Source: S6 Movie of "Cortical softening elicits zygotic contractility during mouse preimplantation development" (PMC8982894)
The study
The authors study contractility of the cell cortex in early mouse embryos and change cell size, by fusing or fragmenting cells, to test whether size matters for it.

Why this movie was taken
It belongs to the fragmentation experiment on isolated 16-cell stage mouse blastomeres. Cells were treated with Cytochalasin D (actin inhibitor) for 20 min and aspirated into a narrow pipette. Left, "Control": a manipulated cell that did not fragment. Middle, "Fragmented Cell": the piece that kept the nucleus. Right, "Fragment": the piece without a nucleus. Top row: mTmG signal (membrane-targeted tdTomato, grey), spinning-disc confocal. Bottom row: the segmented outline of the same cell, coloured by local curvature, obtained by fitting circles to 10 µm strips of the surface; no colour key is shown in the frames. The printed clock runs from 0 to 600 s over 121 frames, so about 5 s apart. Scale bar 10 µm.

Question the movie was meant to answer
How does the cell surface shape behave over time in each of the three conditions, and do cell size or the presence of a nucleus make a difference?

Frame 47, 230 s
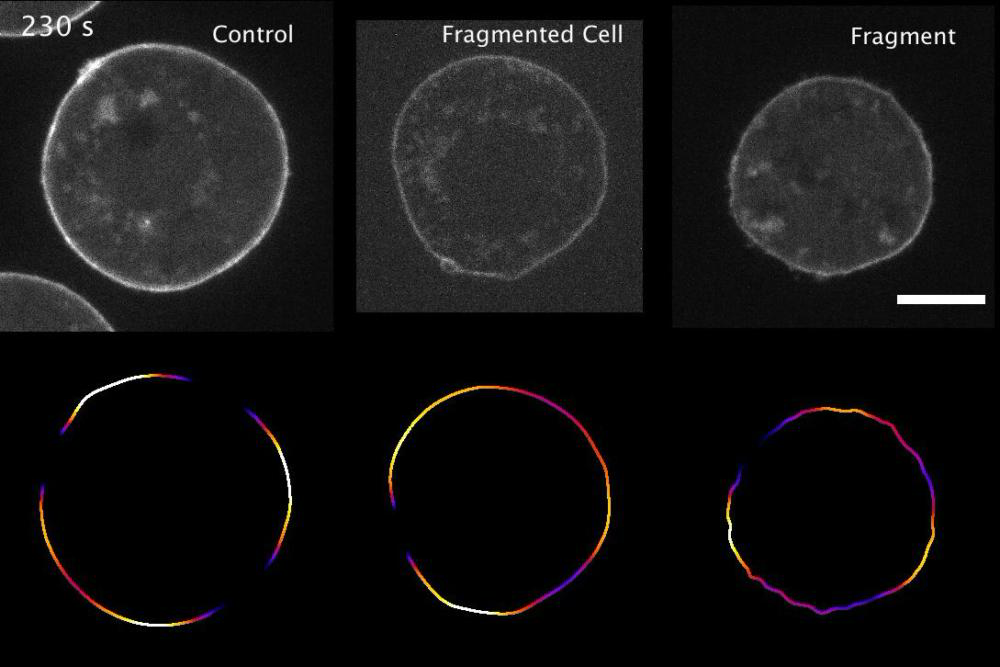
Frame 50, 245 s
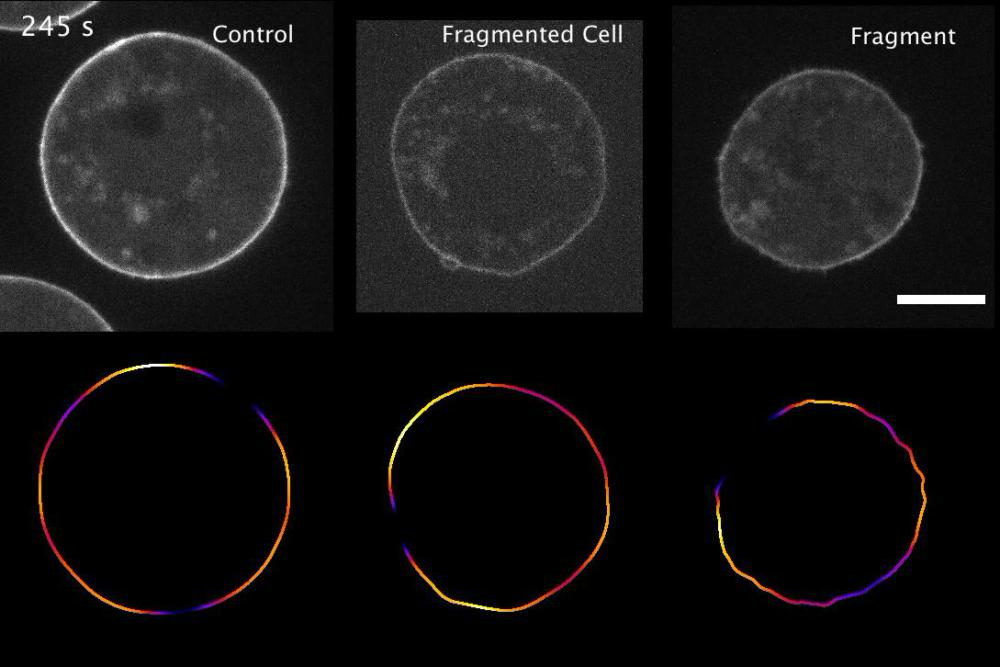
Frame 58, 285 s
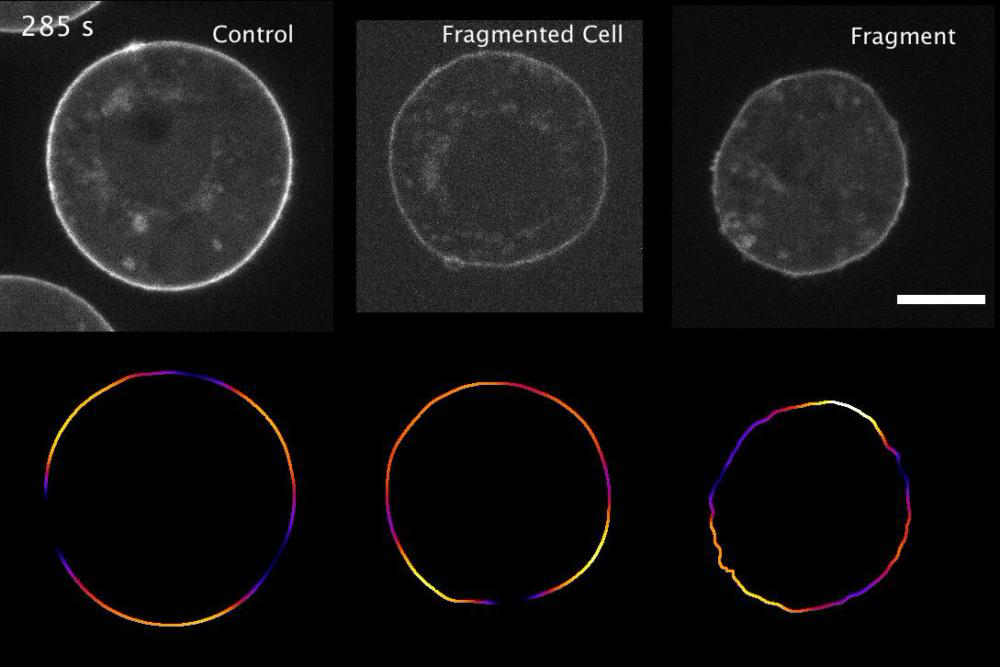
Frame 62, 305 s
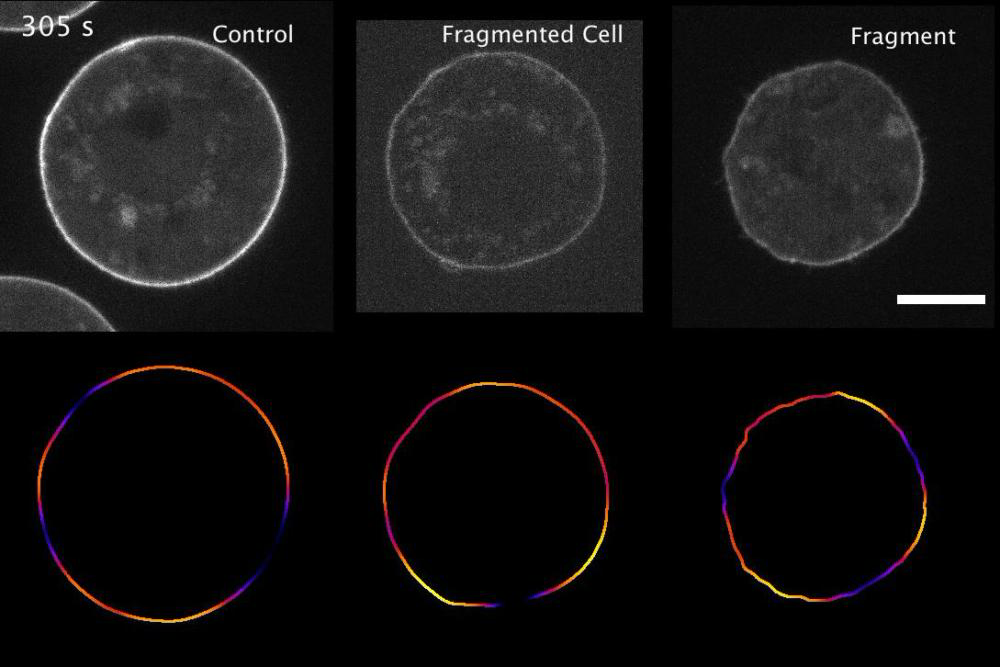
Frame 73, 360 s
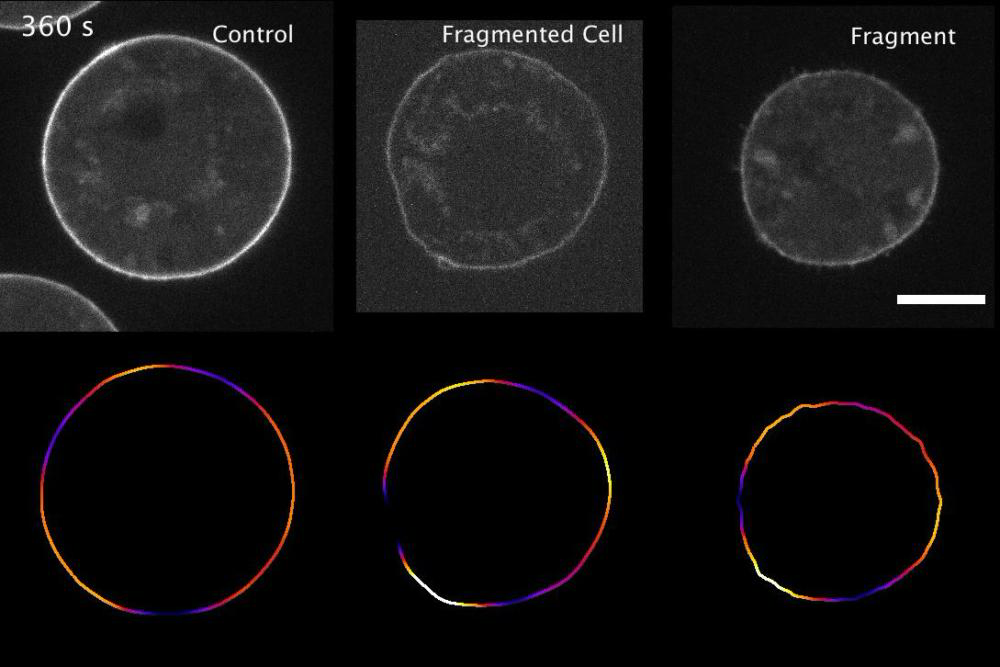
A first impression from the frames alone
The control's membrane bump disappears and returns repeatedly, at intervals close to the pulse period. In the frames the bump is clear at 230 s, absent at 245-255 s, back at 270-290 s, absent at 305 s, back at 325-340 s, absent at 360-390 s, back at about 410-425 s, absent at 440-445 s, largest at 480-510 s, nearly flat at 530-545 s and back at 580 s. The absences are roughly 55-95 s apart. Internal membrane clusters and the dark body below them also blur or fade at some of these times (clearest at 240-245 s). Inference: either the cell rocks in and out of the optical plane in step with its contractions, or the bump is a membrane fold that flattens and refolds with the tension cycle. The notes treat the bump mainly as a curvature artefact. Rocking would mean the waves move the whole cell in three dimensions and would change how travel in one plane is read.

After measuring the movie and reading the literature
A blinking membrane bump suggests a rocking cell
In the one control cell shown, a bright membrane bump fades and returns about every 77 seconds, most likely because the cell turns and tips through the thin imaging plane, although these movements could not be tied to its contraction waves.

Isolated mouse blastomeres sit loose in the dish, so their membrane marks can report whole-cell motion as well as cortical shape. What is missing comes first: this is one cell, without z-stacks, and the link to contraction waves was tested and not found.

The control cell carries a bright knob of membrane at its upper left. It really does fade and return: eight peaks, 55-105 s apart, mean 77 s. In five of eight troughs it is about as faint as bare membrane. The first reader's lists of present and absent frames hold, except that the knob was brighter early and at 330-350 s than at 480-510 s. The recurrence is irregular.

Membrane clusters beneath the knob dim at the same instants (r=0.81), though clusters elsewhere do not. The knob also swings around the outline, and the interior swings with it. Fine membrane texture on the far side, measured without the knob, turns by the same angle as the interior (frame-to-frame r=0.90, slope 0.95, 27 degrees in all). In this cell, membrane and cytoplasm therefore turn nearly as one body. The cell centre wanders by a few pixels, and its position accounts for half of the knob's variation (p<0.001). Local outline next to the knob accounts for none. The best reading is that the cell also tips, carrying a persistent knob through the optical section. The tilt is inferred; simple rise and fall in z remains possible. Evidence against tilt includes weak anti-phase on the opposite side and a negative recurrence test in this cell. A fold opening and closing with tension is less supported, although tension was not measured.

Rocking in step with contractions is not established. The intervals resemble the roughly 80-90 s periods in Fig 3I, but this cell's shape spectrum is broad and peaks near 100 s, and shape predicted none of five motion or fading measures beyond surrogates. Repetition is thin: 1 of 3 cells, the enucleate fragment, looked more alike when back in place, and that may include fitting error; a sturdier version returned nothing.

I found no mention of rotation in the text or the response files searched; several figures of other experiments were not opened. Wave periods agree between PIV and curvature in 4-cell embryos. For this cell, turning at up to 43 degrees per minute is about 0.17 um/s at the rim (calculated), against reported waves near 0.45 um/s, so in-plane wave travel deserves a check. Fast z-stacks and a myosin reporter would decide the cause.

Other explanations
1) Membrane fold that flattens and refolds with tension (about 10%). For: it sits at the membrane, spacing near the wave period. Against: no relation to local curvature next to the knob (r=-0.04, p=0.82) or to radius at any angle (max p=0.92); does not predict the clusters beneath dimming too (r=0.81). Cortical tension was not measured, and a small true change of the knob on top of rocking is not excluded. 2) Bobbing straight up and down, or focus drift (about 25%). For: interior sharpness follows H; opposite clusters are not clearly anti-phase. Against: x-y position predicts H; mean radius hardly changes (r=-0.13, insensitive near the equator); a rough neighbour-edge measure does not follow H (r=0.00). 3) Cytoplasmic streaming alone (under 5%): membrane and interior turn together. 4) Bleaching, saturation or repeated frames (under 2%): bleaching is smooth; saturated pixels are rare; frame differences never fall below 5.5. 5) Contraction waves as the driver of the motion (about 20-25%; a cause, compatible with the main explanation): see novel case.

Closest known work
Nearest opened: PMC8982894 (source): same cells and 80-90 s waves, by PIV and curvature; does not describe rigid turning or tilt. PMC12148041 (passages opened): stochastic actomyosin waves deform and propel Drosophila fat body cells in fluid; same idea that cortical waves can move a free cell, but swimming, with wave perturbations, not rocking of a blastomere. PMC4661982 (passages opened): mouse blastomeres are non-adherent and move during scanning; same practical problem, no periodic turning. Abstracts only: PMC6264906 (starfish cytoplasmic flows follow surface waves), PMC12582641 (keratocyte cell-body rotation by stress fibres). Nine searches found no paper on recurrent rocking of isolated mouse blastomeres. Left as new: one measured example of membrane and interior turning together in a 16-cell blastomere, with displacement-linked fading of surface and internal marks; not a mechanism.

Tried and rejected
Shape-driven rocking: modes 2-3 at zero lag explain 5% of H, 3% of cluster brightness, 8% of x, 11% of y, 22% of angle; adding 20 s lag gives 42, 41, 36, 37, 28%; none beyond surrogates (p=0.96, 0.94, 0.90, 0.66, 0.20; then 0.23, 0.09, 0.28, 0.19, 0.61). Uncorrected exception among many tests: H with mode-2 amplitude r=-0.43, p=0.006, becoming 0.08 with lags. Local curvature at the bump: null. Recurrence of the interior image with cell position: negative in 2 of 3 cells including the control, positive in the Fragment; the Fragment result may include centre-fit error, and the check by image registration gave no output. Recurrence with shape difference: null in all 3 (p=0.53, 0.20, 0.40). Fragmented Cell contour fit was poor (radius s.d. 7.4 px), so its negative is weak. Neighbour as focus reference: crude, second readout hit its search limit. Membrane-against-interior turning was measured only in the control. A streak near 65 deg lies at the printed 'Control' label and was excluded.

